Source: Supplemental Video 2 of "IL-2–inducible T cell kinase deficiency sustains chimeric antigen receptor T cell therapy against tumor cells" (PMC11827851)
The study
The authors use Cas9 RNP electroporation to delete ITK, a kinase in T cell receptor signalling, in human T cells carrying a CAR against CD19, and test how these cells behave with CD19-expressing tumour cells in culture and in mice.

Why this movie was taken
It is one of three matched recordings: control (nontargeting guide) CAR-T cells with MEC1 cells, ITK-knockout CAR-T cells with MEC1 cells (this one), and MEC1 cells alone. MEC1 is a chronic lymphocytic leukaemia line. CAR-T cells were sorted as GFP+, so green should mark them (the legend does not state the display colours). Red is CellEvent Caspase 3/7 Red, an apoptosis reporter, in any cell type. CAR-T to MEC1 ratio 2:1. Single panel, Incucyte transmitted light with green and red overlaid; field 1.75 x 1.29 mm, scale bar 400 µm. The printed clock runs from 0 to 2 days over about 97 frames. No condition label is printed; identity rests on the caption and file order.

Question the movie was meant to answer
What happens to MEC1 cells over 48 hours with ITK-knockout CAR-T cells, and does apoptosis signal appear, when and where?

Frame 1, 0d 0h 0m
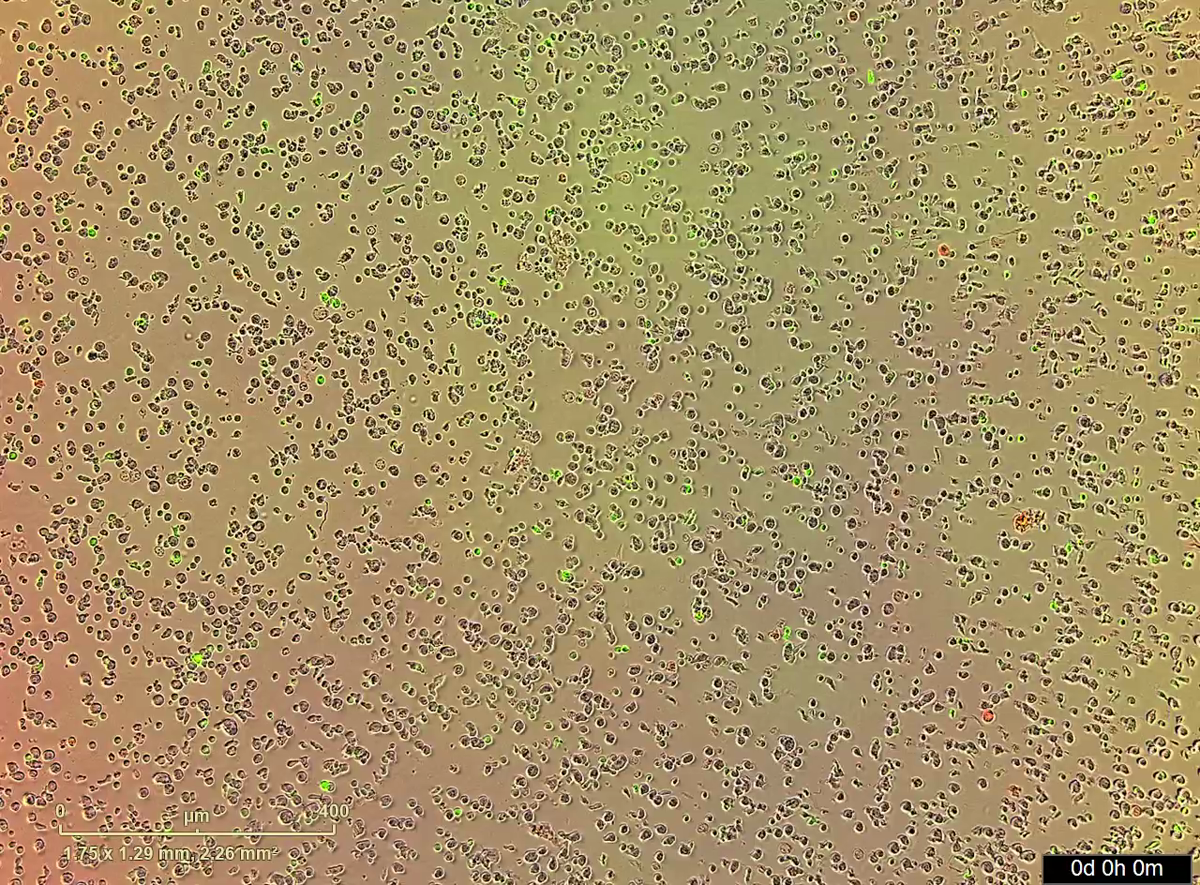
Two human cell populations share this well: T cells carrying a CAR against CD19, with ITK deleted, and MEC1 leukaemia B cells that display CD19. When a CAR binds CD19, its signalling tail is phosphorylated, mainly by LCK, and recruits ZAP-70. ITK normally then helps activate PLCγ1, driving calcium and downstream signals for adhesion, cytokine production and granule release. Perforin and granzymes, or death ligands, can then switch on caspases 3 and 7 in the target, and the CellEvent reporter lights up once those caspases cleave it. The experiment asks whether CAR signalling without ITK still suffices to kill MEC1 cells.

At time zero the co-culture looks freshly mixed and little killing has registered. Cells lie singly or in small groups across the field, many of them touching, though touching does not prove synapses. Larger round cells are probably MEC1, and smaller, sometimes elongated ones probably motile T cells. Distinct GFP marks far fewer cells than a 2:1 ratio predicts, so many CAR-T cells are probably too dim to identify here. Only a handful of cells or clumps carry caspase signal, most likely death carried over from culture or handling; the broad tint is uneven background, not apoptosis.

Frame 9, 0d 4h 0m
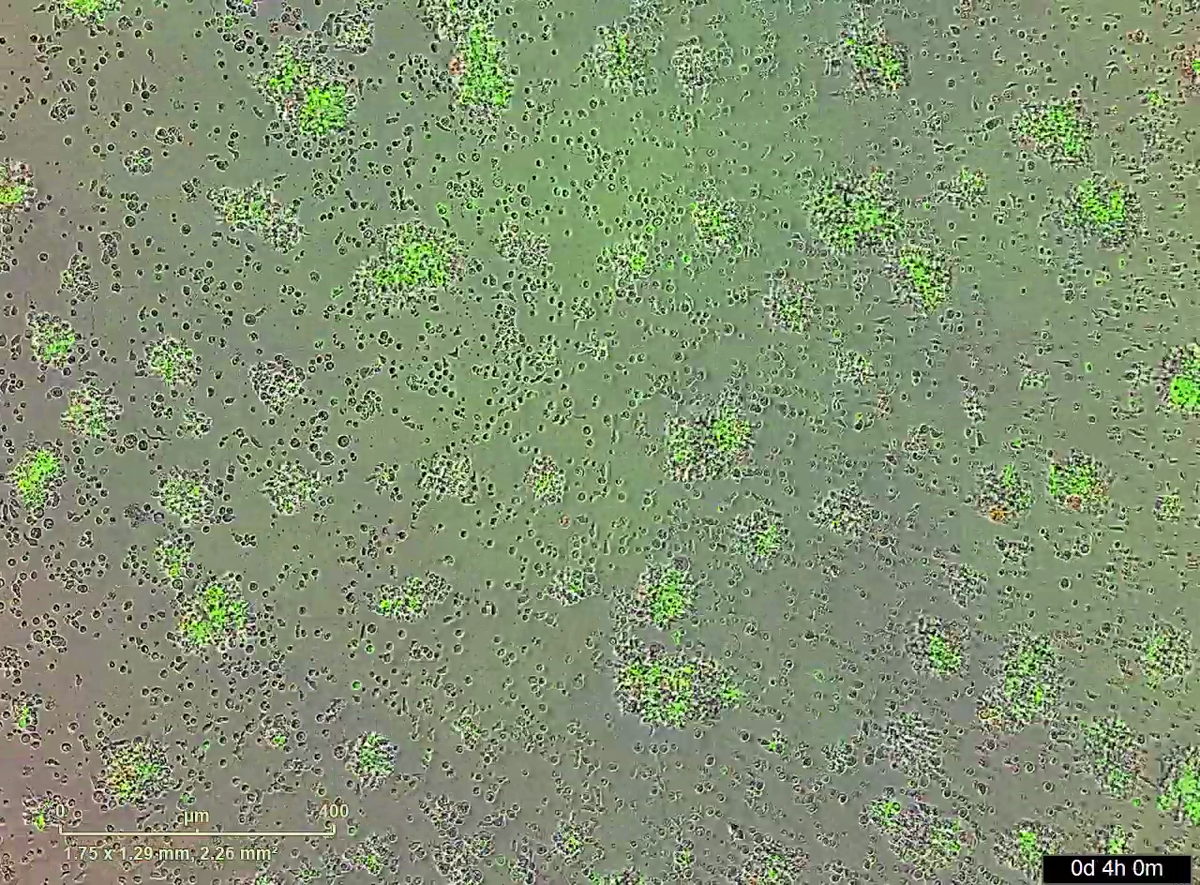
The CAR-T and MEC1 cells have gathered from a scattered suspension into dozens of multicellular clusters. More cells appear on the well floor by 30 minutes, probably by settling. Small aggregates form by 1.5 hours, then become fewer, larger and more GFP-rich through 4 hours, as neighbours probably merge and motile T cells join. GFP concentrated inside them places CAR-T cells there, and CD19-bearing MEC1 cells are probably their partners. CAR binding to CD19 would start contact, and LFA-1 gripping ICAM-1 could strengthen it. ITK promotes integrin activation downstream of the T cell receptor, yet clustering proceeds without it, on the same schedule as with control CAR-T cells. MEC1 cells alone are still mostly dispersed at 4 hours, so this early gathering probably depends on the T cells.

The stronger GFP probably reflects crowding and stacking, perhaps also rising expression. Caspase 3/7 signal now flecks several clusters, suggesting early killing, but most cells lack it and the dying cell type is unresolved. Many cells remain outside the clusters, but isolated large ones fall to about a third of their 1-hour number, as expected if MEC1 cells are being drawn in.

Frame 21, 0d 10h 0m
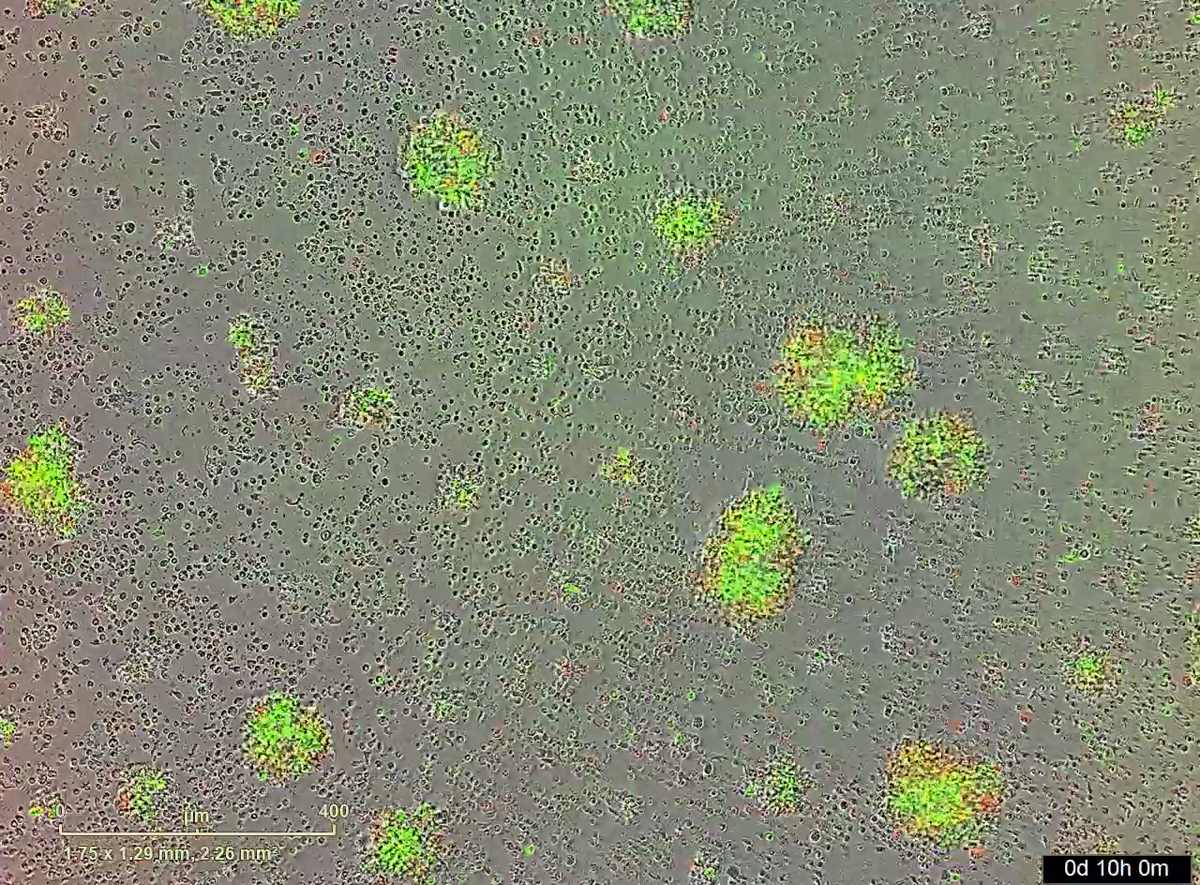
The CAR-T and MEC1 cells are consolidating into fewer, larger, rounder aggregates, and apoptosis is now building within them. Whole clusters shift and fuse: two meet in a V near mid-field at 7 hours, merge by 8 and are compact by 9. Continued cell-cell adhesion and T cell crawling would pull merged clusters round, though fluid drift may help bring them together. Many small, GFP-poor aggregates disappear, by joining others or dispersing.

Abundant single cells remain between clusters, but most are now small. Isolated bodies over 12 µm across, typical of larger MEC1 cells, number about 10 per mm², against about 180 at the start and over 100 in MEC1 cells alone at this time. MEC1 cells have therefore mostly been gathered into clusters, or have died and shrunk; the small bodies could be T cells or cell remains.

Caspase 3/7 signal rises from about 6 to 7 hours, mostly in GFP-rich clusters and often toward their rims, with a few scattered positive cells outside. This fits contact-dependent killing of MEC1 cells by CAR-T cells lacking ITK, probably through granzymes or death ligands. At the rims, targets may sit outside a T cell core or dying cells may be displaced outward, but bright GFP may mask central signal. Overlap with GFP may be stacking, or some dying CAR-T cells.

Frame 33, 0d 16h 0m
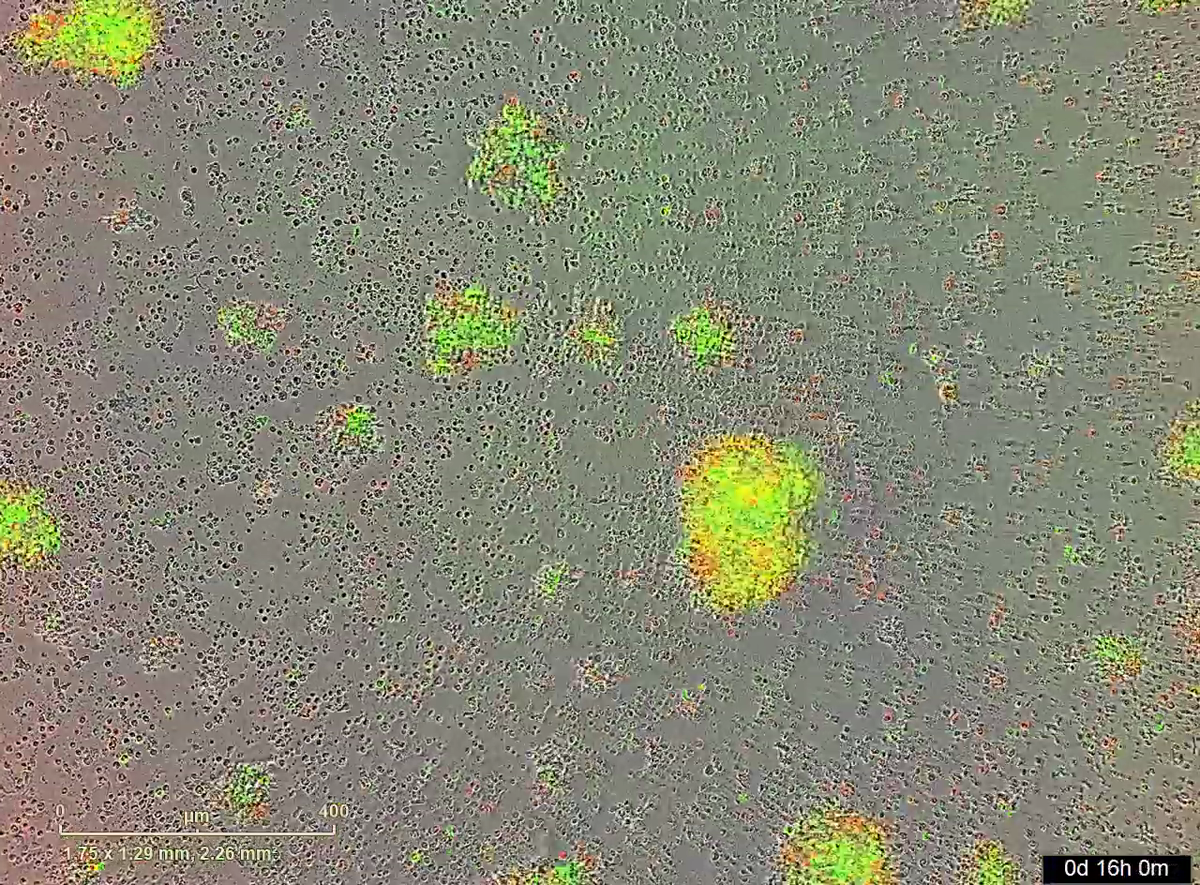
The CAR-T and MEC1 cells keep pooling into large shared aggregates, where caspase 3/7 activity is now spreading. Three neighbouring clusters fuse in sequence: two touch by 11 hours, the third joins by 12, and the elongated mass then rounds up more slowly to about 200 by 260 µm. Fast joining followed by slow compaction fits new adhesions forming at the contact, then cell rearrangement and pulling. Whole clusters also drift in and out of view, so their number here does not measure gain or loss.

Inside the fused mass, caspase signal extends from rim patches to broad overlap with GFP by 16 hours. CAR-T cells lacking ITK are probably still killing MEC1 cells, with crowding letting one T cell meet several targets. Stacking in a thicker aggregate would also intensify both signals, and some CAR-T cells may be dying. Caspase-positive cells lie scattered beside the mass, probably shed or left behind as it moved, while most single cells remain negative.

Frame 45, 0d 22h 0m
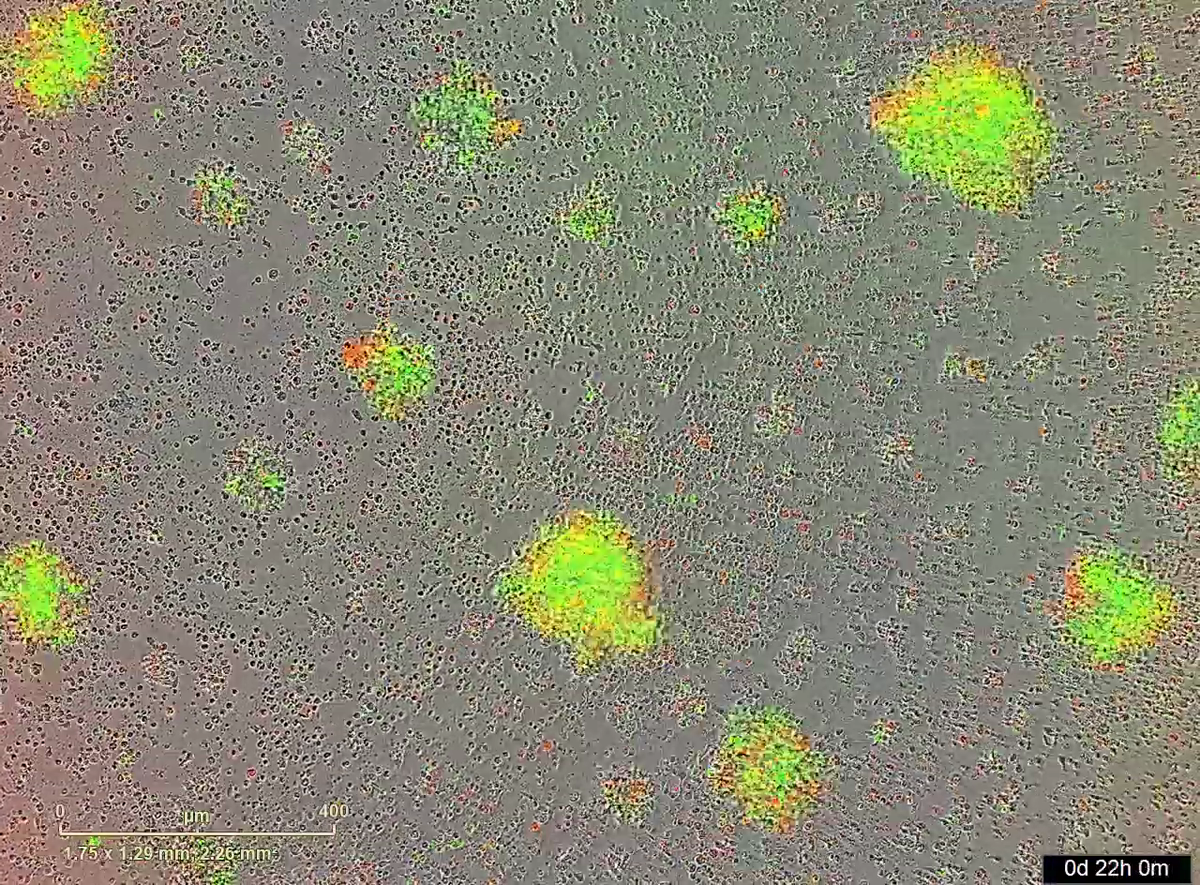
The CAR-T and MEC1 aggregates are still remodelling, and caspase 3/7 signal across the field reaches its highest level so far near 20 hours before easing slightly. Part of that rise comes from a large caspase-bearing aggregate entering at the upper edge. The fused central mass turns triangular by 17 hours, rounds up by 19, absorbs a small neighbouring cluster by about 21, then becomes irregular again. It behaves like a soft, cohesive tissue, probably remodelled by adhesion, T cell crawling and fluid drift.

Its earlier broad caspase overlap gives way to a GFP-dominated core with a patchy caspase-positive rim. Cleaved reporter normally stays in dead cells until they break up, so they have probably been displaced, shed or masked by brighter GFP. In a smaller cluster, compact GFP-poor caspase patches form at the edge from 20 hours, and one is about 45 µm wide by 22. These are probably groups of dying MEC1 cells, killed locally or pushed outward, though dying CAR-T cells that have lost GFP remain possible.

Scattered caspase-positive cells between clusters increase from about 55 to 75 per mm², against about 20 in MEC1 cells alone, so co-culture adds death beyond that baseline. Most single cells there are negative, but they are too small to be typical MEC1 cells, so they do not show that targets are escaping.

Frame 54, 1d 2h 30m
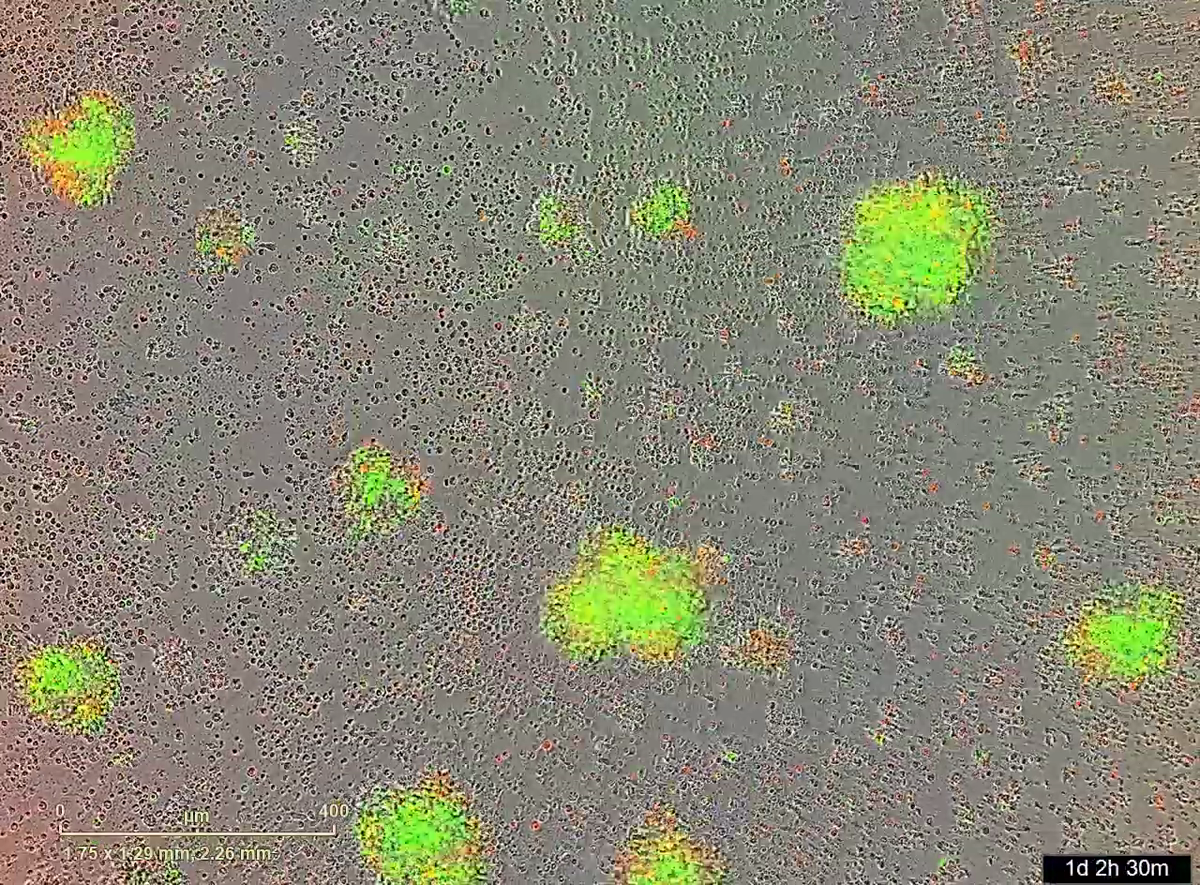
The CAR-T and MEC1 aggregates keep remodelling while caspase 3/7 signal within them starts to fade, even as scattered positive cells between them increase to about 90 per mm². Dying cells are probably being shed, breaking up or becoming hidden beneath GFP faster than new deaths add signal there. The compact caspase-positive patch on the mid-sized cluster shifts around its edge by 23 hours, as if the cluster tumbles. It then shrinks, and by 26 hours only scattered positive cells remain there. Loss of a whole patch fits shedding, breakup or burial better than recovery, since caspase activation usually commits cells to death. A smaller cluster meanwhile gathers caspase-positive cells along one side, projecting outward by 26.5 hours, consistent with local killing or extrusion.

The central mass rounds by 24 hours, elongates at 25, then becomes lobed, so it stays deformable rather than settling into a sphere. The largest aggregate compacts to roughly 230 µm with GFP dominating, perhaps hiding internal death. Cluster traffic across the field edges continues. The abundant caspase-negative bodies between clusters are mostly small, so they do not measure MEC1 survival.

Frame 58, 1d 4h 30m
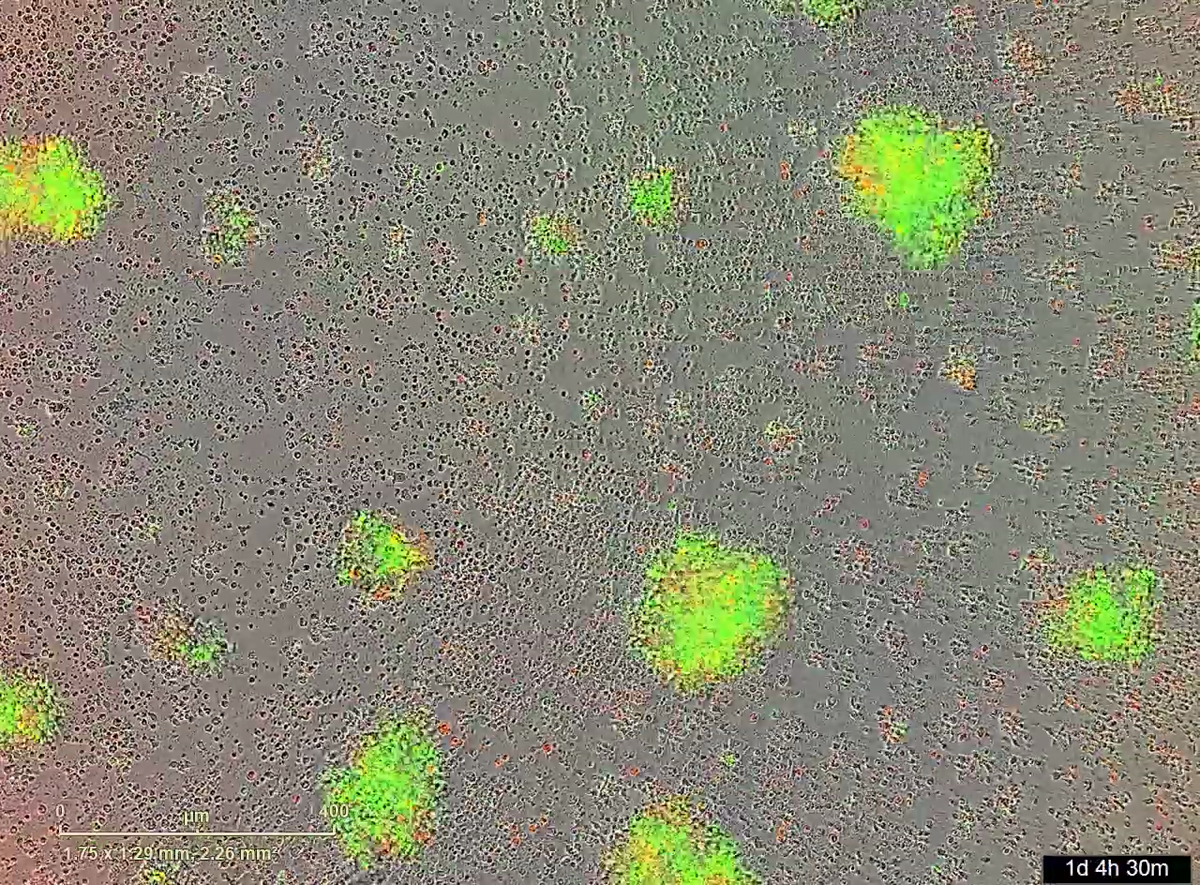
The central CAR-T and MEC1 aggregate takes up a neighbouring GFP-poor, caspase 3/7-positive clump, showing directly how dying cells can move into a larger mass. By 27 hours the aggregate has shifted roughly 140 µm onto the clump's position, and a caspase-rich patch appears on that side. That shift in half an hour is probably rolling or fluid drift more than coordinated crawling. The mass then becomes notched at 27.5 hours, triangular at 28 and round again by 28.5, about 225 µm across, while the patch breaks into scattered signal. Cell rearrangement has probably mixed or buried the dead cells, so caspase signal in an aggregate need not mark where killing occurred.

The small cluster's projecting caspase-positive cells are largely gone, fitting shedding or reabsorption, while the largest aggregate turns wedge-shaped with signal along one flank. Caspase signal within the aggregates as a whole keeps falling; burial, breakup of dead cells or fewer new deaths could explain that.

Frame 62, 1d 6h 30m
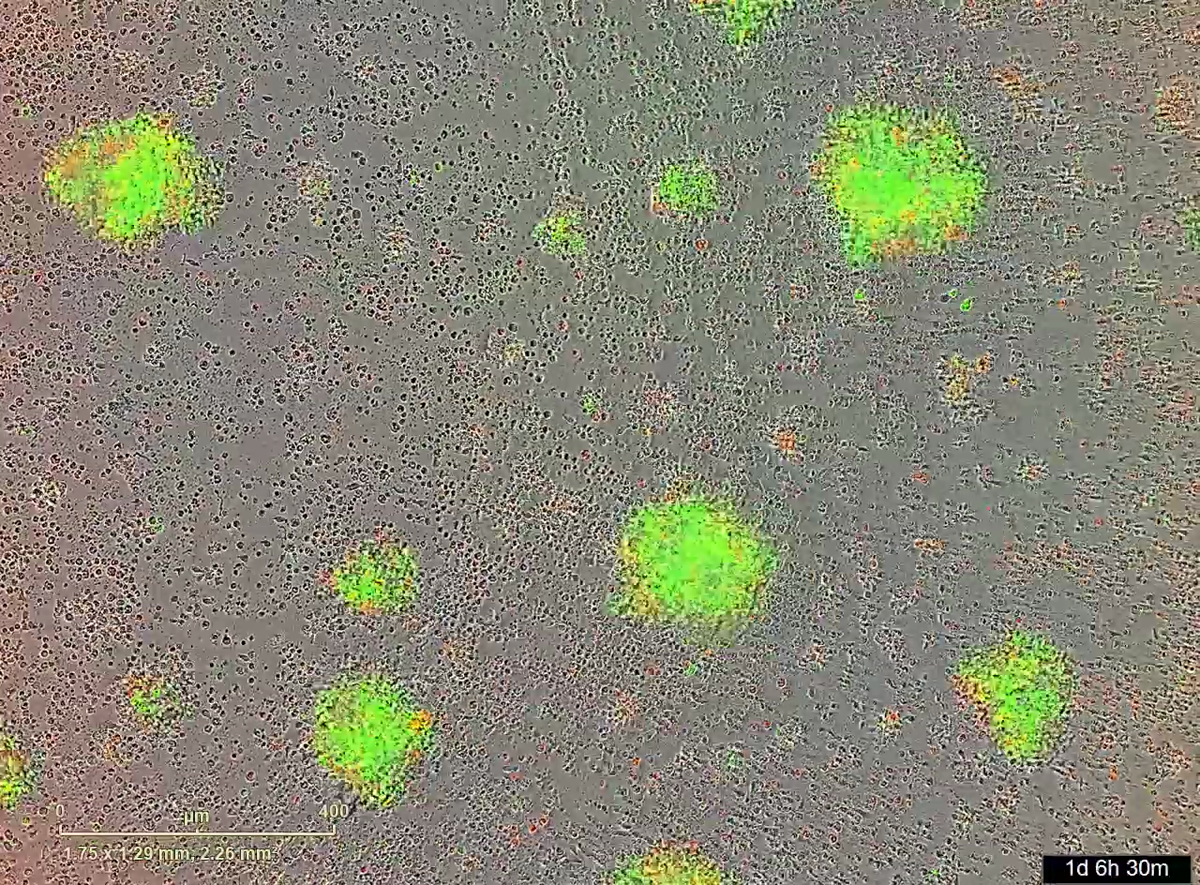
The CAR-T and MEC1 aggregates keep moving and reshaping, gathering dying cells in some places and leaving them behind in others. The aggregate nearest the right edge carries a GFP-poor, caspase 3/7-positive clump on one side at 29 hours. The clump becomes a cap by 29.5 and lies along the neighbouring flank by 30, as if the aggregate rotated or its cells rearranged. Over two hours it travels roughly 180 µm, leaving scattered caspase-positive cells near its former position. These are probably dead MEC1 cells, held too weakly to travel with it, though dying CAR-T cells remain possible.

Neighbouring aggregates move in different directions, so one uniform current cannot explain the traffic; local convection, rolling and T cell pulling could all contribute.

The central mass again becomes GFP-dominated, while the wedge-shaped aggregate rounds up with caspase signal at its lower edge. Signal is therefore redistributed while it declines overall, so loss of old dead cells now seems to outpace new visible death.

